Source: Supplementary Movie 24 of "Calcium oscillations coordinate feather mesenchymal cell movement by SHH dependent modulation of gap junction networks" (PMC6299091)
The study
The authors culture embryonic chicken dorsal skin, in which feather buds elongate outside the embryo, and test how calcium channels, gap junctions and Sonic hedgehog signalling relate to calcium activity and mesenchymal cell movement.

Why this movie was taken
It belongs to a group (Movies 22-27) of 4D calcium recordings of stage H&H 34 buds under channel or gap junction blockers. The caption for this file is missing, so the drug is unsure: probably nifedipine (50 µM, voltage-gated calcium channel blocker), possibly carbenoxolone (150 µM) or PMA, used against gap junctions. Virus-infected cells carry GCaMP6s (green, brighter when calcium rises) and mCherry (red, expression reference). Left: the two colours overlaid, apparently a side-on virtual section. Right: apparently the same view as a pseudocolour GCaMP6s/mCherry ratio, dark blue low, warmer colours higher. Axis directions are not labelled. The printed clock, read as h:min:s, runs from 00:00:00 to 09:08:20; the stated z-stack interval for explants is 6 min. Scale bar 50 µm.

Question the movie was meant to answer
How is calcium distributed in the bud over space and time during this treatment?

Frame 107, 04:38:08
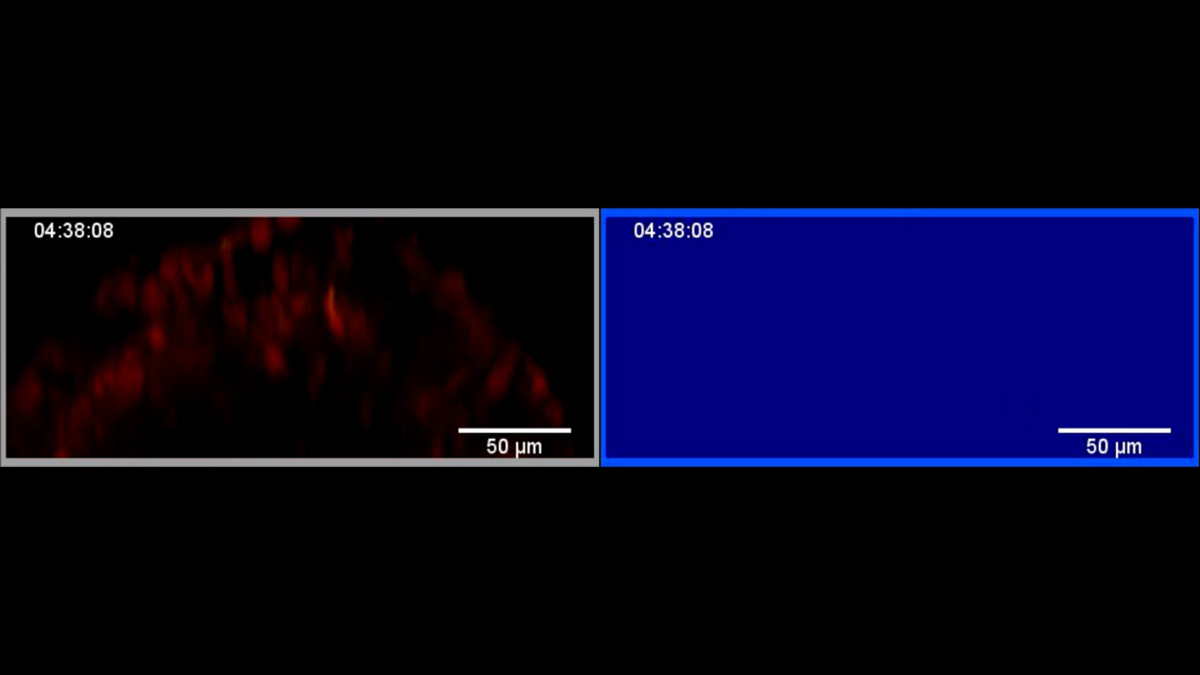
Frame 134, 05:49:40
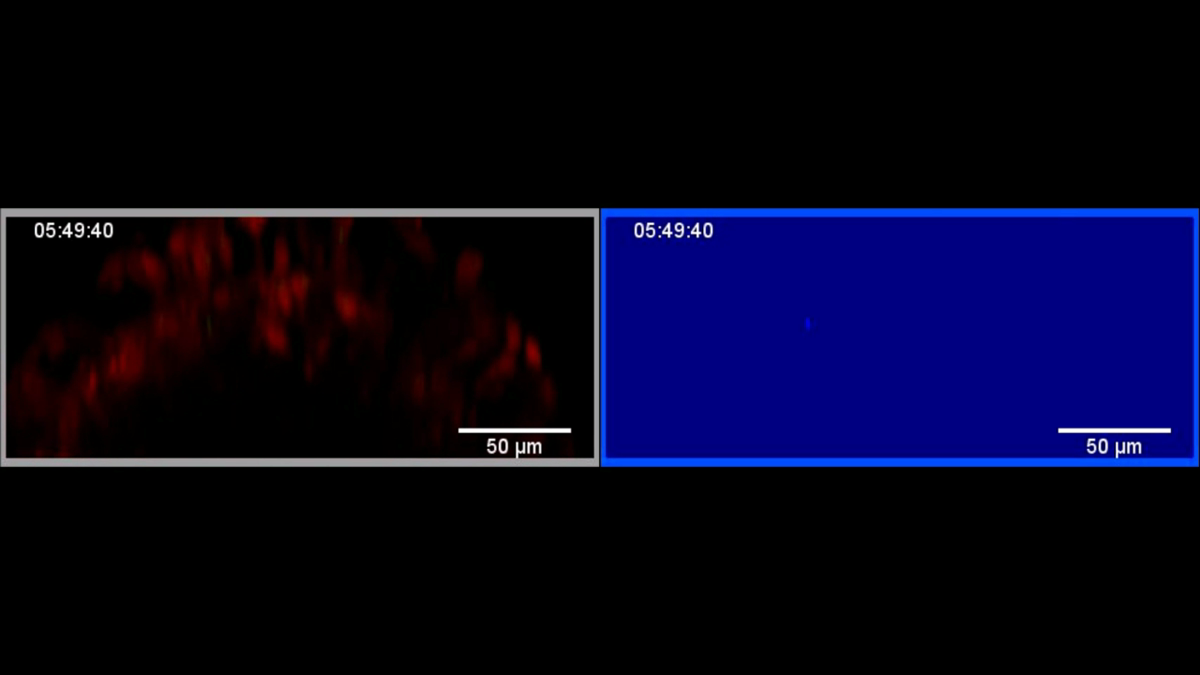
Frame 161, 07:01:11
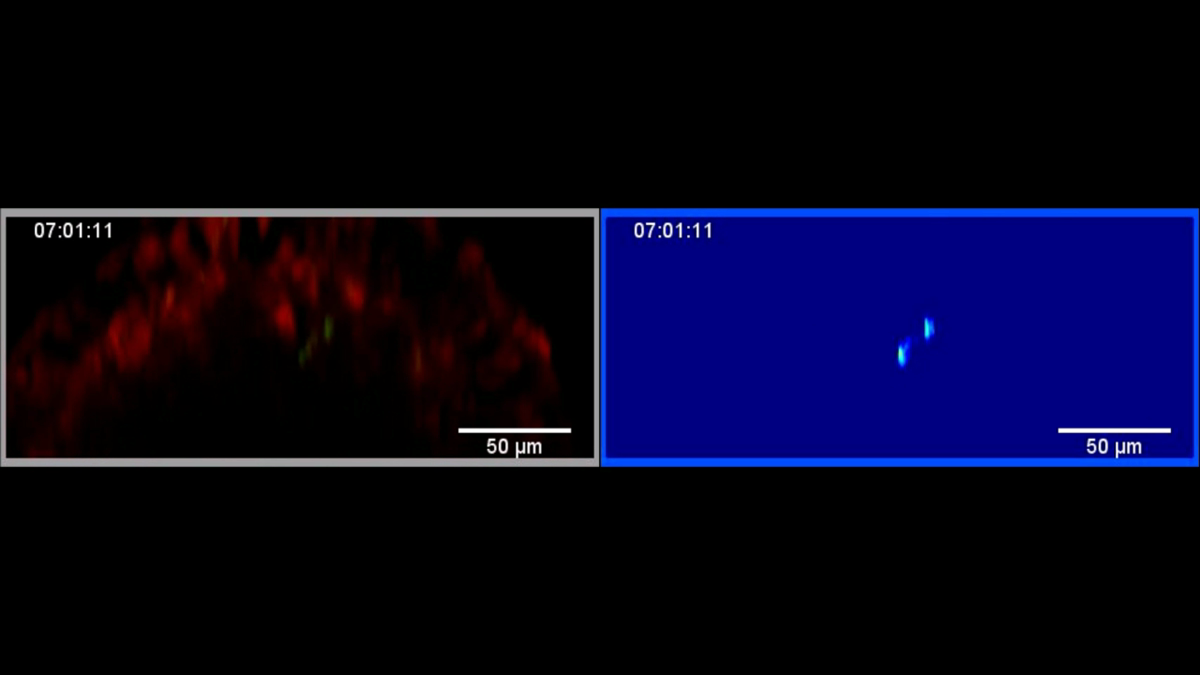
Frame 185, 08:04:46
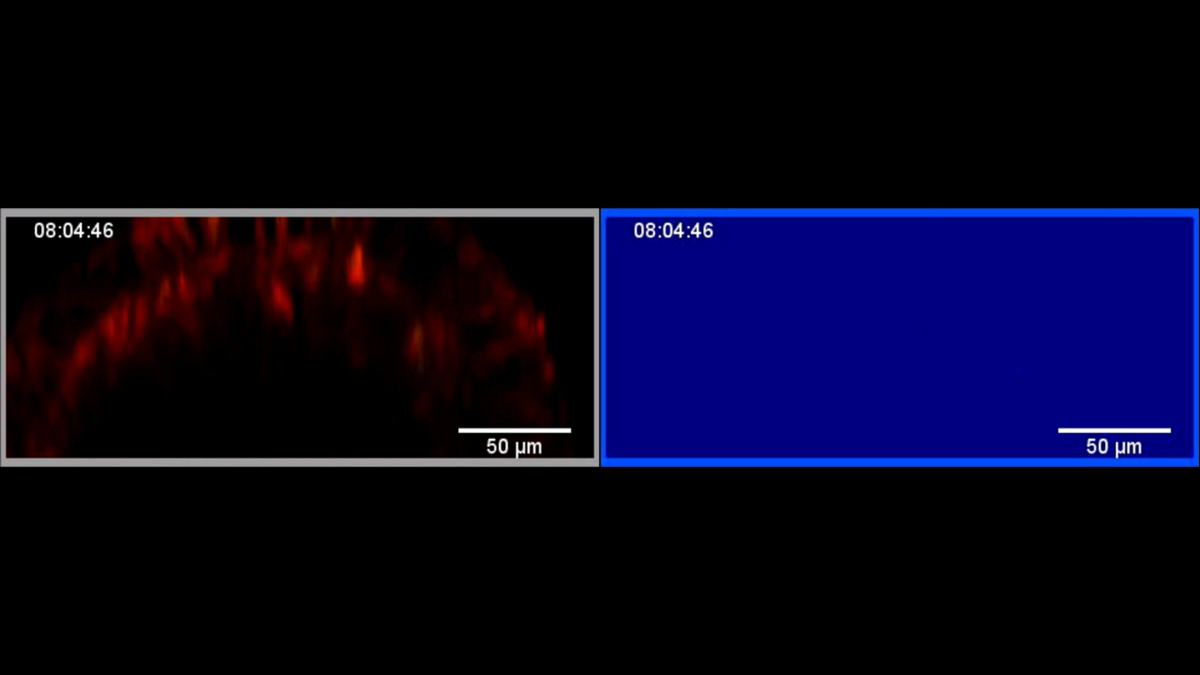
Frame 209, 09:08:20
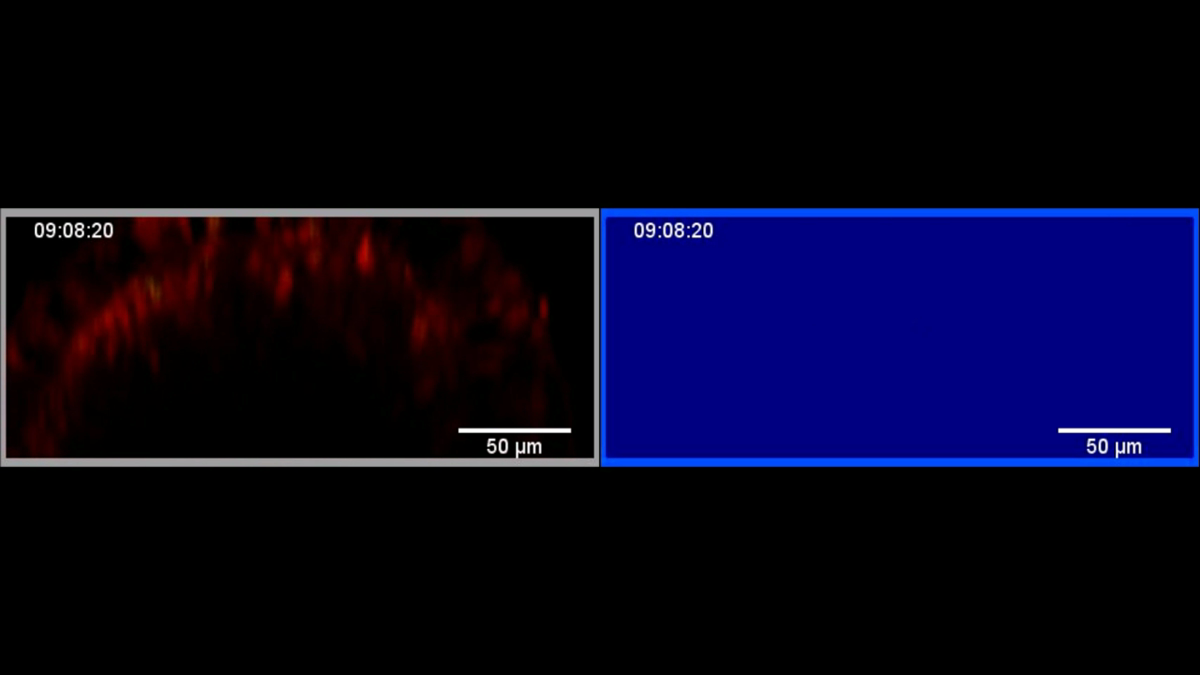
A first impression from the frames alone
Two core sites rise together, hold a long plateau, then fall out of step and flicker alternately. Seen: two sites roughly 16 µm apart become strong in the GCaMP6s/mCherry ratio at 06:21-06:29. They stay raised to about 07:01-07:09, with a faint chain between them at 07:01. At 07:17 only the lower is strong, and later flickers alternate (upper at 07:32 and 07:48, lower at 07:40 per the notes). Known: calcium usually equilibrates within one cell far faster than one stack, so the divergence favours two cells. Inference: a locally coupled pair that uncouples would mean coupling is not fully abolished. A shared trigger, joint stress or two damaged cells would look the same. No other event in this section lasts this long while involving more than one site.

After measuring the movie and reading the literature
Two cells share a 50-minute calcium rise
In one feather bud treated with a calcium channel blocker, two cells 15 µm apart switched on within 8 minutes of each other and stayed on for about 50 minutes, while a brighter cell outside the slice was also on; what links them, if anything, is untested.

The tests that would name a cause are missing: no second nifedipine bud, dye transfer, death marker or fast imaging could be run from these files. What follows is one event in one bud.

Nifedipine blocks voltage-gated calcium channels, and the broad rhythm of the one control section opened is absent here. The caption confirms an 18 µm side-on section under nifedipine.

The two spots are real. They lie 15 µm apart; the upper appears at 06:21, both are on at 06:29 and stay on to 07:09, and at 07:17 only the lower remains. That is about 50 minutes each. The onset is a green rise without a fall in red, and red bodies sit at both places for several stacks beforehand. The whole-bud movie shows both onsets, so the cells did not simply enter the slice; there they pass my threshold for only 4 and 5 stacks, so it does not confirm the full duration.

Several measurements cut against the first reading. The plateau fluctuates, and the sites correlate only weakly within it (0.65 over 8 stacks). Some ratio peaks come partly from falling red. The alternate flicker is mostly a display-floor effect: the upper site dips and partly recovers, while the lower ends, perhaps by leaving the slice.

The pair is not alone. A brighter cell is on from 06:21 to about 07:41, and 4 of the 9 longer-lasting tracks in the whole-bud movie start at 06:21-06:37. Shuffled onsets rarely give so many close pairs (p 0.002), but all four pairs are this event, the cutoffs were post hoc, and triplets among all 50 tracks are not significant (p 0.20). Onsets also cluster at the end of the movie. In the PMA bud, neighbouring long sites start about five stacks apart, so the synchrony is not repeated.

I lean towards a locally linked group (60%), of which injury to the bright cell is a serious version: it becomes two-lobed and fades, and wounded keratocytes excite neighbours. Chance is 25%. Gap junctions are plausible but untested, and nifedipine does not target them.

The paper speaks of 'sparse' transients, and its Fig. 5a plot carries an undiscussed bump at about the same time. Nifedipine-resistant transients in kidney mesenchyme are published, as are small calcium communities in fly blood progenitors. What is left is a single undescribed instance of a known kind.

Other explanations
Exclusive shares, with the 35% above.
1. Injury-led: damaged bright cell with responding neighbours, 25%. For: exceeds the scale, becomes two-lobed, then fades; wounded keratocytes excite neighbours (PMC7029045). Against: upper and bright sites both appear at 06:21, though 8-min sampling could hide an order; authors report no TUNEL change with nifedipine. No death marker.
2. Chance overlap of independent long transients, 25%. For: isolated mesenchymal cells show uncoordinated long-lasting fluctuations; all-track triplets not significant; Movie 22 has another onset burst at the end (8 onsets in the last 4 stacks, against 7 in the 5 stacks at 06:21-06:53). Against: p 0.002, post hoc.
3. Bud-wide trigger (mechanical or diffusible), 10%. For: a site about 60 µm away joins at 06:53. Untested.
4. One cell with two processes, 5%. For: green chain. Against: two red bodies 15 µm apart before onset; divergence at 07:17.
Artefact: entry into the slice and falling red are excluded for the onset; falling red contributes to some later ratio peaks, slice exit is not excluded for the lower site's end, and the display floor makes most of the alternation.

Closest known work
Nearest: PMC6404591 (opened, passages): embryonic rat kidney mesenchyme; 50 µM nifedipine had little or no effect on spontaneous transients; cell-to-cell spread 'only rarely observed'. Same: nifedipine-resistant activity in embryonic mesenchyme. Differs: 40 min windows, no space or time correlation found. What is left as new: one instance of a close group starting nearly together and lasting about 50 min.
PMC6299091 (source, passages): same bud, bump plotted, not described.
PMC11032476 (opened, passages): fly blood progenitors, gap-junction communities of 3-14 cells; other organism, seconds scale, systematic statistics.
PMC7029045 (opened, passages): keratocyte wounding raises neighbours' calcium by ATP and/or gap junctions; laser wound.
PMC11161087 (opened, passages): feather gap junctions; no such event in passages read.

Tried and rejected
Entry into the slice and falling red as causes of the onset: rejected. Lower site's exit from the slice: not rejected. PMA movie as a repeat of the synchrony: rejected, starts about 5 stacks apart. Uniqueness of the event: not shown; 2-5 sites at 06:21-07:41, but other stacks reach 4 and onsets also cluster at the end. Triplets among all 50 tracks: not significant. Within-plateau correlation: weak. Rebuilding the paper's ROI trace: loose match only. Searches found nothing closer.

